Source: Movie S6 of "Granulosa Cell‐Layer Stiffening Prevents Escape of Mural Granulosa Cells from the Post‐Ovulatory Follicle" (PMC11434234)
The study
The authors culture mouse ovarian follicles, give the ovulatory signal hCG, and test how mural granulosa cells (mGCs, the cells that later form the corpus luteum) behave when the follicle wall is opened, and whether focal adhesion proteins matter.

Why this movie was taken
It belongs to the knockdown experiments in cultured follicles. Follicles received lentivirus carrying a scrambled control shRNA (si-Control, label at left) or RNA interference against both vinculin and talin-1 (si-VCL+TLN1, label at right), two structural proteins of focal adhesions. According to the text, follicles were tested 6 h after hCG: an operator blinded to group pierced the wall once with a microneedle, then pressed the surface with the non-needle tip, under a stereo microscope. No fluorescent marker is described for this movie. Panels are side by side and may appear gradually at the start. Scale bars 200 µm. No clock is seen in the supplied frames; frame interval and playback speed are not stated.

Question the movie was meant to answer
Does knocking down VCL and TLN1 together change what happens to the mGCs when the follicle is punctured and pressed?

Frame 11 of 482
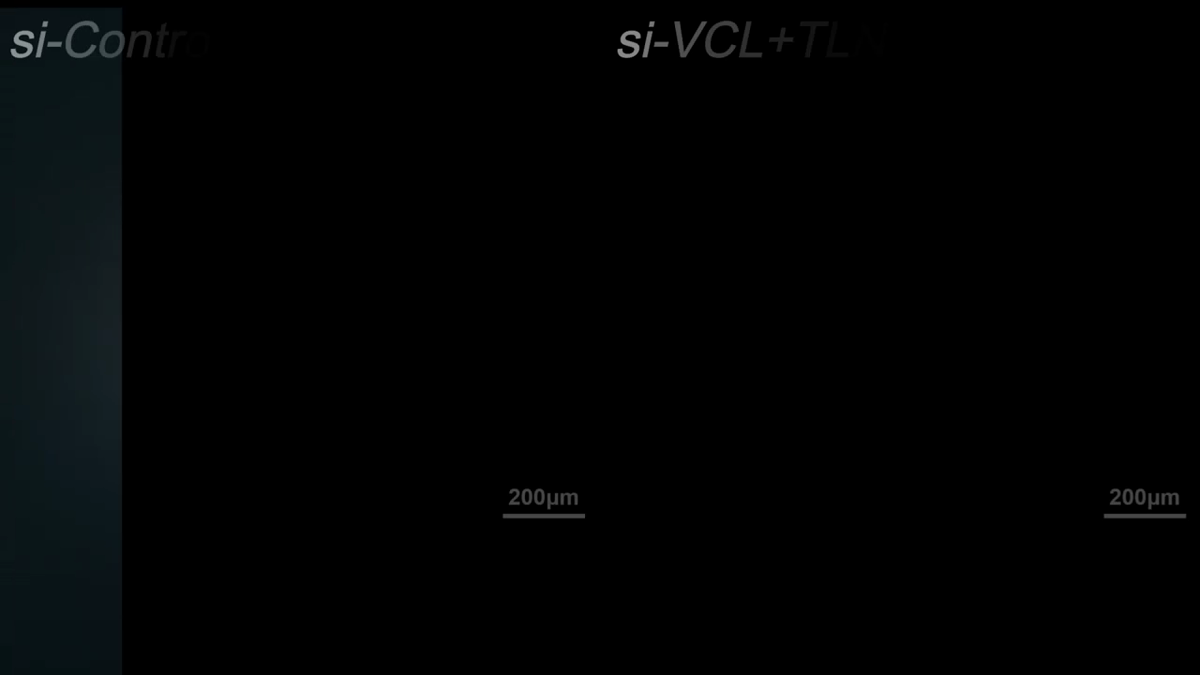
The system is the mouse ovarian follicle in culture, a fluid-filled ball whose wall has an outer theca, a basement membrane and, inside it, several layers of mural granulosa cells (mGCs). The mGCs surround the antrum, where the oocyte sits within its cumulus cells. In vivo, the LH surge, mimicked here by hCG, makes mGCs begin luteinizing while cumulus expands and the wall weakens at the apex. At rupture the cumulus–oocyte complex leaves, yet most mGCs must stay behind to build the corpus luteum.

Focal adhesions could help hold them. In other cells, talin-1 links integrins to actin and, when stretched, exposes sites that bind vinculin, which reinforces the link under load. Removing both should weaken a cell's mechanical grip on matrix. At 6 h after hCG, normally well before ovulation in mice (about 12 h), puncture and pressing impose an opening and an outward force, so the test asks whether mGCs hold or come out with the fluid.

No follicle can be judged yet: the control panel is only fading in, showing a strip of blurred background, and the knockdown panel is still blank. Wall integrity, mGC position and the needle's contact are therefore unknown in both groups.

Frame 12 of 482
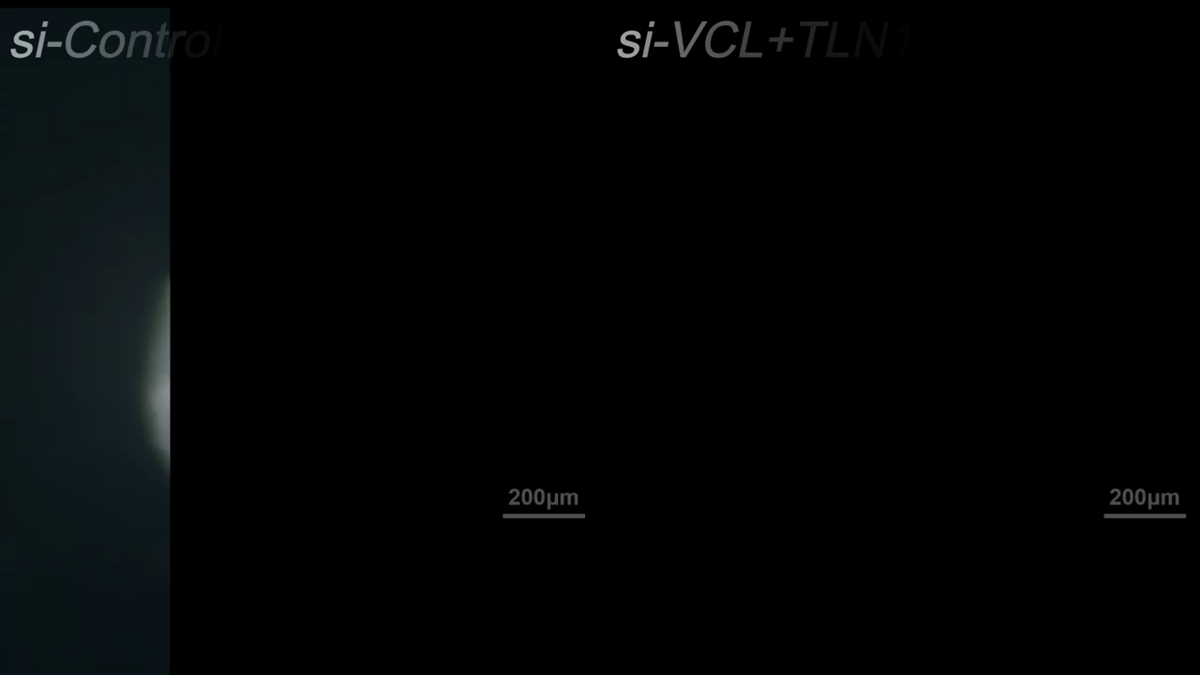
The control follicle is probably just coming into view. The wipe now uncovers the margin of a pale, convex body that is brighter than the medium, as expected if a dense, multilayered wall of theca and mGCs scatters light in an unlabelled view. Its outline looks smooth, with no cells or fluid visible beyond the short stretch shown. That would fit a wall still holding its contents, but the edge is soft and most of the body is hidden, so a puncture elsewhere cannot be excluded, nor can the identity of the body be certain.

The brightening comes from the panel being revealed, so it says nothing about a response of the mGCs to hCG or to force. The vinculin and talin-1 knockdown follicle is still hidden, and adhesion cannot yet be compared between the groups.

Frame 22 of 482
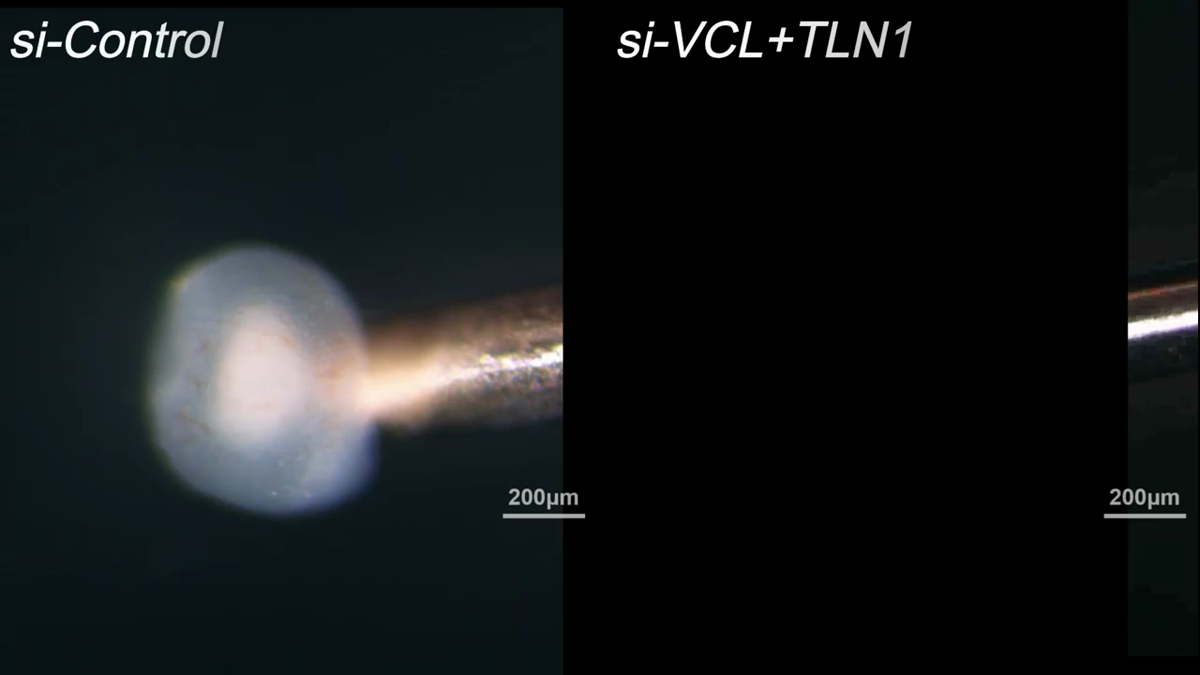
The control follicle is now in view as a closed, rounded body with the instrument against it, and no cells or fluid lie outside the visible outline. This confirms that the pale margin seen earlier belonged to the follicle. It is about 0.55–0.65 mm across, in the range of a large antral to preovulatory mouse follicle. Its translucent outer zone probably includes theca and mGC layers. The denser centre could be the cumulus–oocyte complex, granulosa tissue seen through its full depth, or partly illumination, so it cannot be assigned. Small reddish flecks may be remnants of thecal vessels.

The wall bulges beside the needle, perhaps where it is locally deformed. The image is held still while the panel is revealed, so the unchanging shape says nothing about how the wall resists force. The needle overlaps the wall in this view, so whether it has pierced is unclear. Intact mGC retention is therefore not yet evidence of adhesion under load. In the knockdown panel only the instrument shaft is visible.

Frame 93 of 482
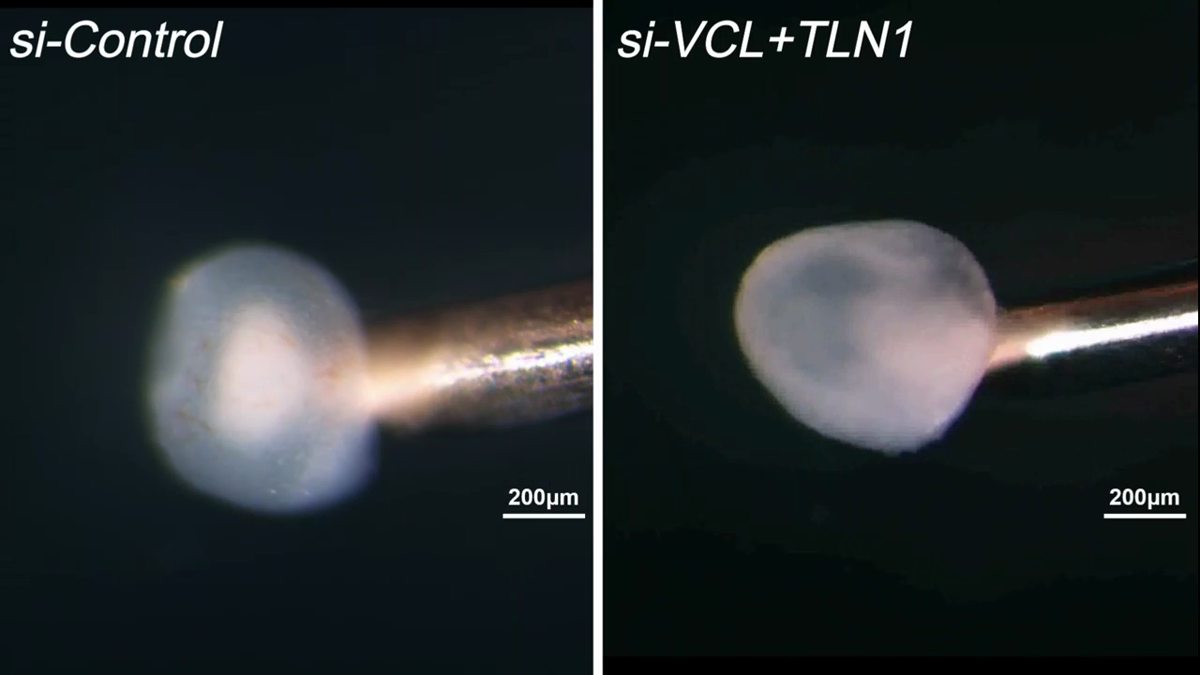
The knockdown follicle is still a closed, rounded body before visible release, so losing vinculin and talin-1 has not by itself made this follicle fall apart. It measures roughly 0.6 mm across, close to the control, with a continuous outline and no cells or fluid outside it. That fits other supports remaining: the basement membrane and theca enclose the tissue, and cadherin and gap junctions link granulosa cells to one another. Residual protein after knockdown could also contribute.

Its darker interior is probably the fluid-filled antrum, bordered by more strongly scattering mGC layers. The denser tissue beside the needle could be thicker granulosa or the cumulus–oocyte complex, though lighting may contribute.

Playback is held while both follicles are labelled, so their stillness does not report resistance to force. Both walls touch an instrument, but puncture is not evident, and mGC grip remains untested.

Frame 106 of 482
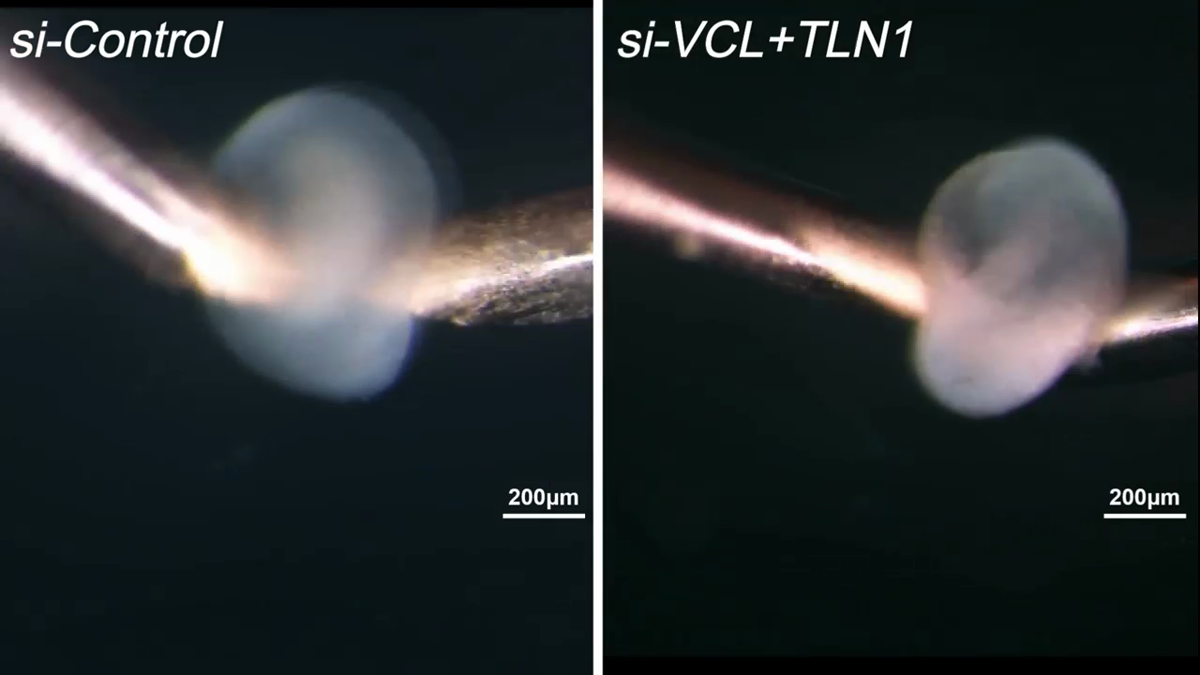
Both follicles are now under mechanical load and deform without visibly spilling their contents. A second instrument presses each one against the first, and by the end both are pinched into two lobes. Antral fluid hardly compresses, so squeezing the middle probably pushes it to either side and stretches the theca, basement membrane and attached mGCs there.

The knockdown follicle is bent early, looks round again once the tool shifts, then is pinched anew. That suggests the wall and its fluid still recoil elastically without normal vinculin and talin-1, although turning of the follicle could contribute.

No plume of cells leaves either follicle. A small pale tuft beside the knockdown follicle's holding needle could be extruded cells or a shred of wall tissue; it is too small to call release. The tools hide the contact sites, so piercing remains unconfirmed. Without a clear opening, retained contents may reflect an intact wall rather than mGC adhesion, and the differently applied forces prevent comparing stiffness.

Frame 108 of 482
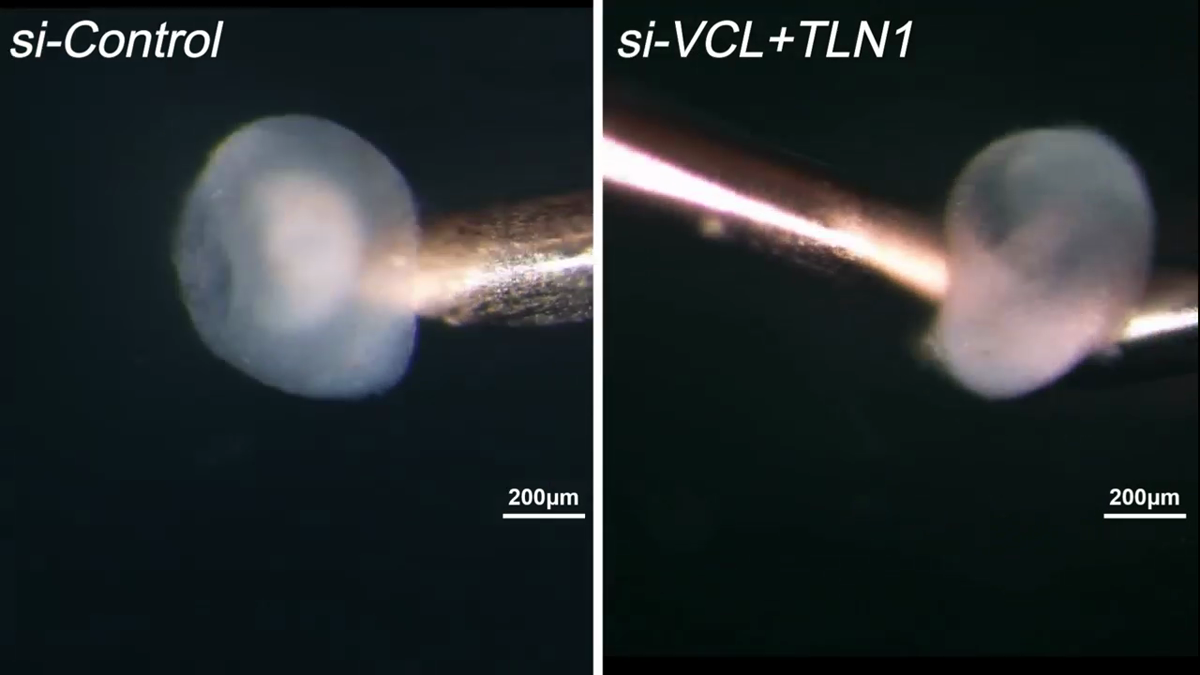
The control follicle rounds up once the pressing tool is gone, keeping its contents, while the knockdown follicle, still squeezed, begins to show a little material outside its wall. The control's two lobes merge into one body with no cells around it, so theca, basement membrane and antral fluid probably recoil together and the mGC layers stay within. The tool vanishes from one frame to the next, possibly at an edit, so the speed of recoil cannot be judged. A darker crescent with a slightly rough margin where the tool had been may be antral fluid or locally disturbed wall. The dense centre remains without that tool, favouring real tissue, though light from the holding needle may add to it.

In the knockdown, a small fuzzy tuft appears where the pressing tool meets the wall. It could be the first mGCs squeezed through an opening, as weakened integrin–actin anchorage would predict, or torn theca. It is too small to decide, and only this follicle remains under load.

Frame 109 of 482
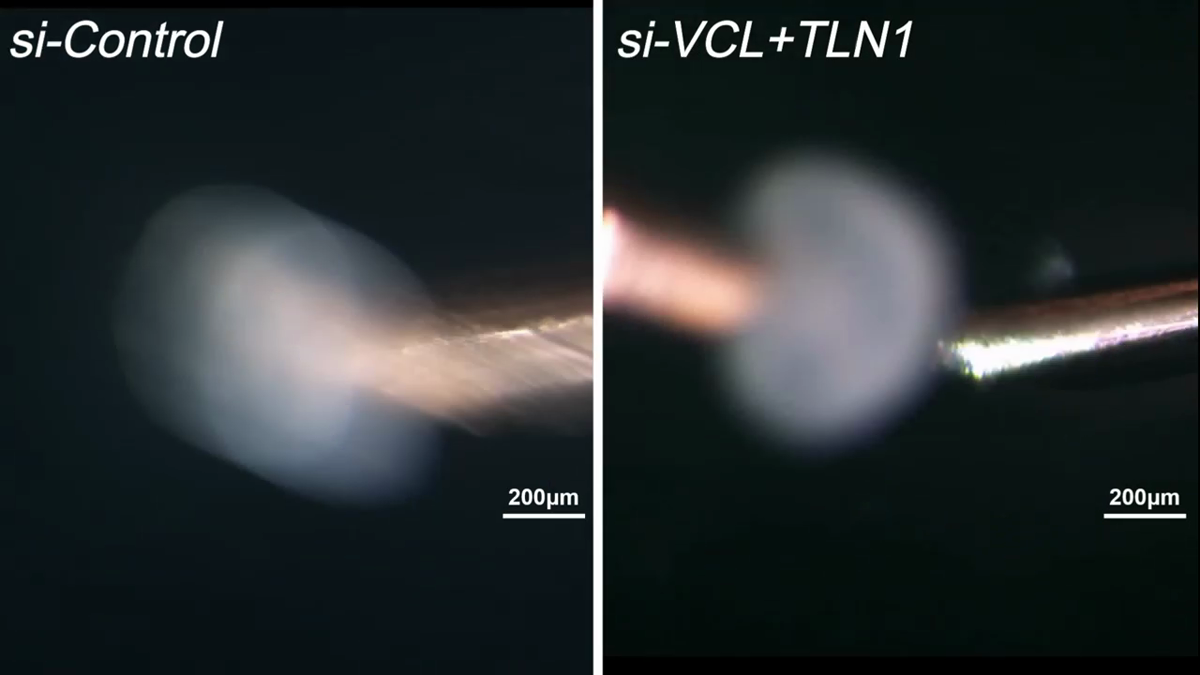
Both follicles are being moved by the tools, and neither visibly sheds a mass of mGCs. The knockdown follicle has lost its deep pinch and sits as one broad body, notched where the pressing tool overlaps it, with the other needle's tip now exposed at its opposite margin. With the load eased, antral fluid probably flows back between the lobes while theca and basement membrane recoil, showing again that elastic shape recovery survives loss of vinculin and talin-1. Turning could also contribute.

The fuzzy tuft noted earlier is no longer discernible, but the follicle is out of focus, so its loss cannot be read as retraction. A faint speck away from the wall could be a few detached cells or debris, too little to count as mGC release.

The control's elongation is largely motion smear, since its needle is streaked too, so it is not evidence of stretching. The exposed needle tip could precede or follow piercing; no opening is visible, and mGC retention remains untested.

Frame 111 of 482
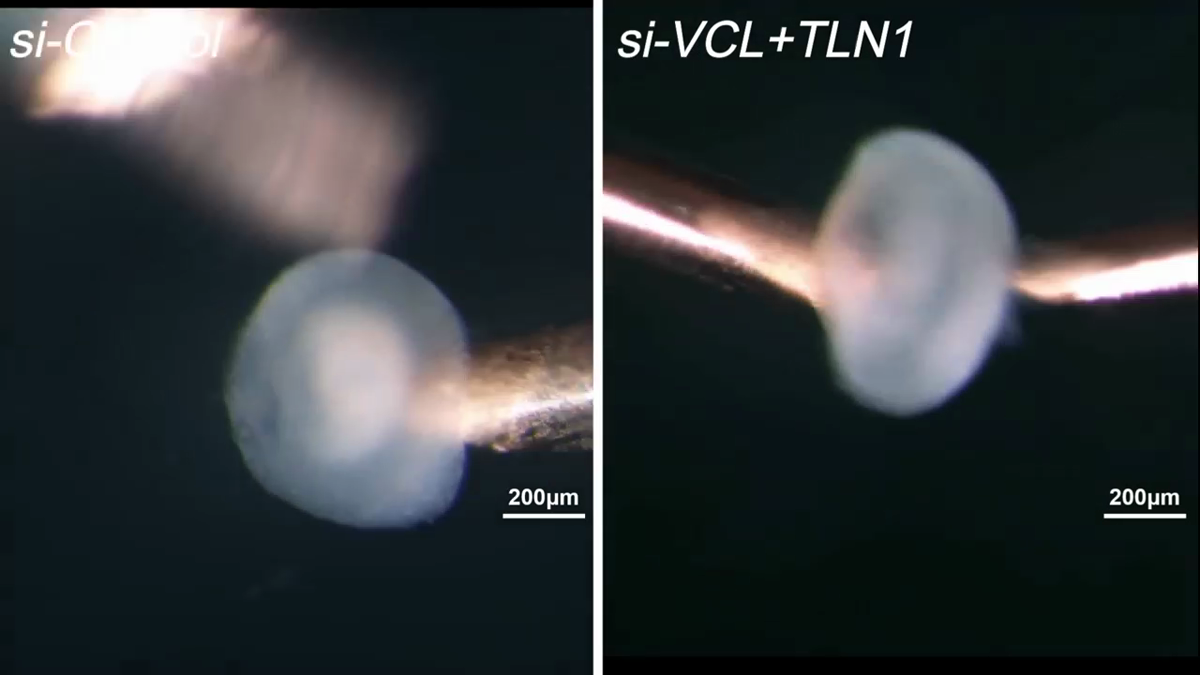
The knockdown follicle stays whole when the holding needle leaves its wall, so no open wound is draining its antrum on the visible side. It remains on the end of the pressing tool, so that tool may have caught or pierced the wall, although sticking or support from the dish could do the same. With one side clear, a darker interior, probably antrum, is bordered by a thick pale band that likely combines theca and mGC layers. This suggests mGCs still line the wall despite reduced vinculin and talin-1. The needle then returns, and the follicle sits between both instruments, longer than it is wide. It was already flattened before that contact, so the shape cannot be credited to new pressure alone.

A small tuft clings to the wall beside the returning tip, with a hint of it before contact. It lies on the side where the first tuft was seen beside this needle and is probably the same tissue; the second tuft, at the pressing tool, is not visible. Being attached, it could be a few extruded mGCs or torn theca.

The control is rounded again around its dense centre, supporting the reading of motion smear, and a second tool has just reached its margin. Neither follicle releases a cell mass, so mGC adhesion remains untested.

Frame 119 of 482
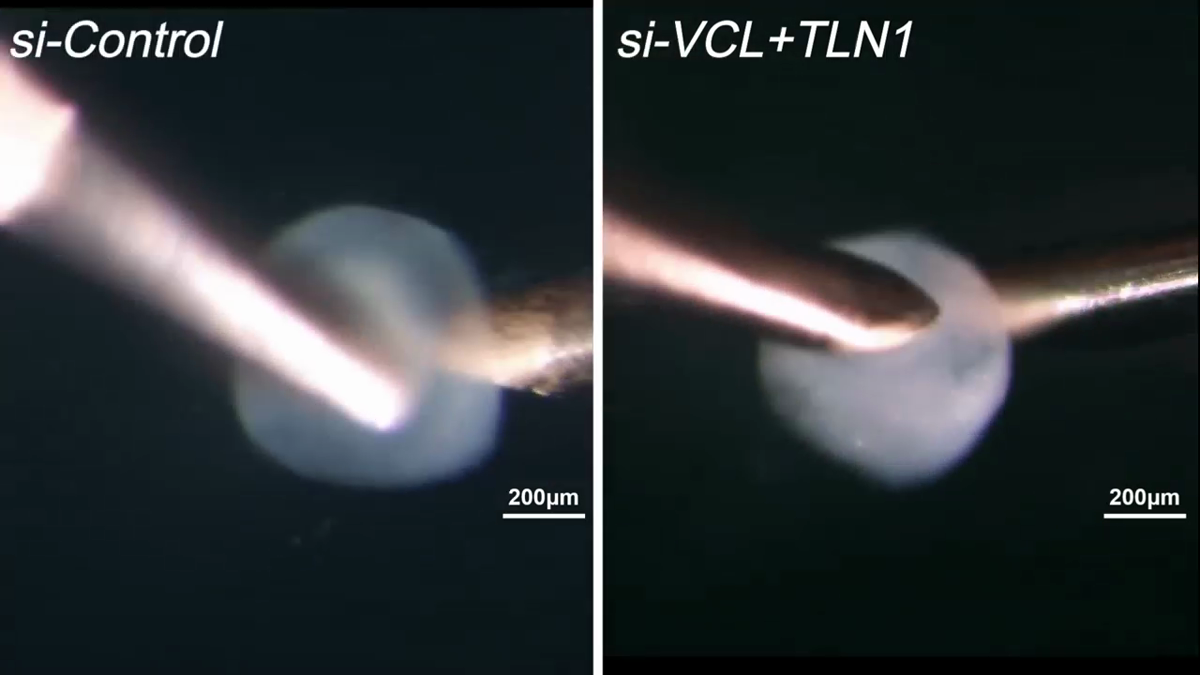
Both follicles are being pressed again across their faces, and both keep their antral contents and mGCs inside the visible wall. The control narrows where the tool crosses it, then broadens as the tool shifts, so its fluid is probably pushed aside and returns while theca and basement membrane recoil. Its dense centre appears on either side of the tool, which supports real internal tissue, though not its identity.

The knockdown follicle, freed from one tool, becomes rounder and keeps its breadth before being pressed once more, which argues against major drainage. Turning could explain part of the change in shape. Its dark interior gives way to an evenly pale, mottled surface, probably because the near wall now faces us. The tuft is not discernible, perhaps hidden by that turn, so it has not grown into an obvious outflow of mGCs.

The tool covers much of each follicle, so puncture is still unconfirmed. Retention here shows a containing wall, and does not separate mGC adhesion between groups.

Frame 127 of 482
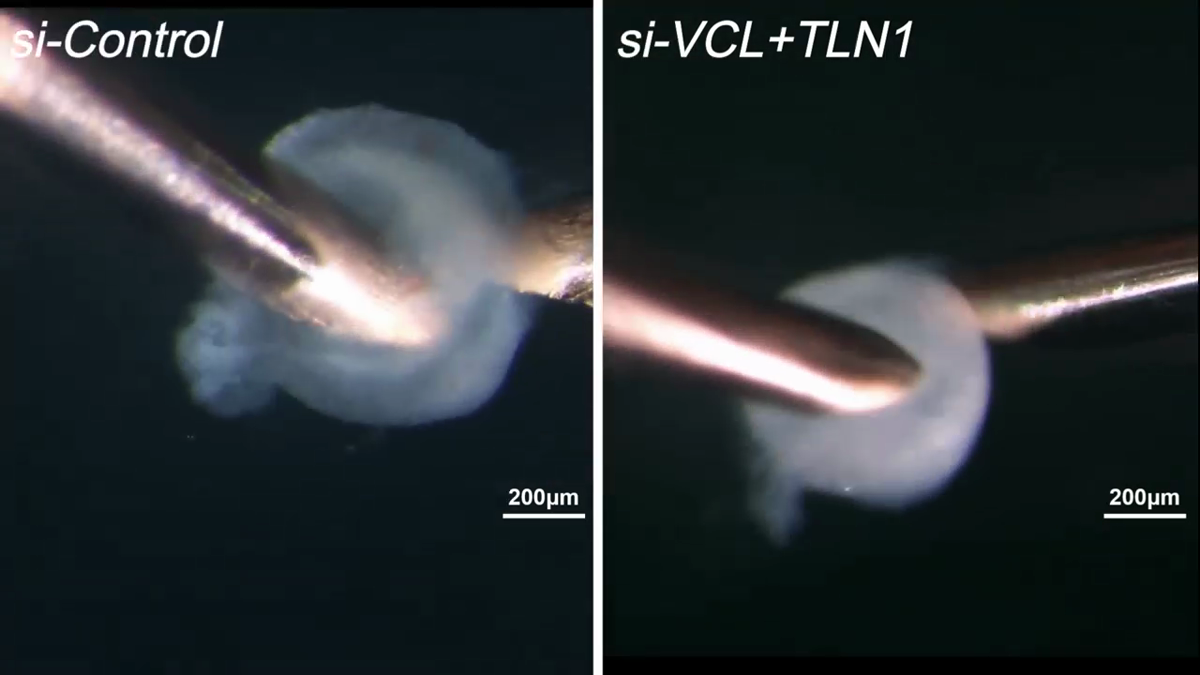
Both follicles now have an opening, and pressing drives tissue out of each, so mGC retention is finally being tested. The wall's containment, which explained the earlier lack of release, has failed locally, whether at a puncture or at a tear.

In the control, a small bulge beside the tool grows into a knobbly mass about 0.25–0.3 mm across, joined to the follicle by a neck. It emerges on the side where the margin looked rough after earlier pressing, so that spot may have been the puncture. It stays together instead of scattering, so its cells are probably still bound to one another or by matrix. It could be the cumulus–oocyte complex, a sheet of mGCs, or both; no oocyte can be made out. A thick pale band still lines the wall, so much granulosa probably remains.

The knockdown sheds a narrower, ragged strand that lengthens to roughly 0.2 mm, perhaps mGCs carried by antral fluid. The two releases begin at almost the same point in playback, but the follicles were handled separately, so their relative timing means little. So far the control has extruded more, so greater loss after vinculin and talin-1 knockdown is not yet shown. Force and opening size may differ.

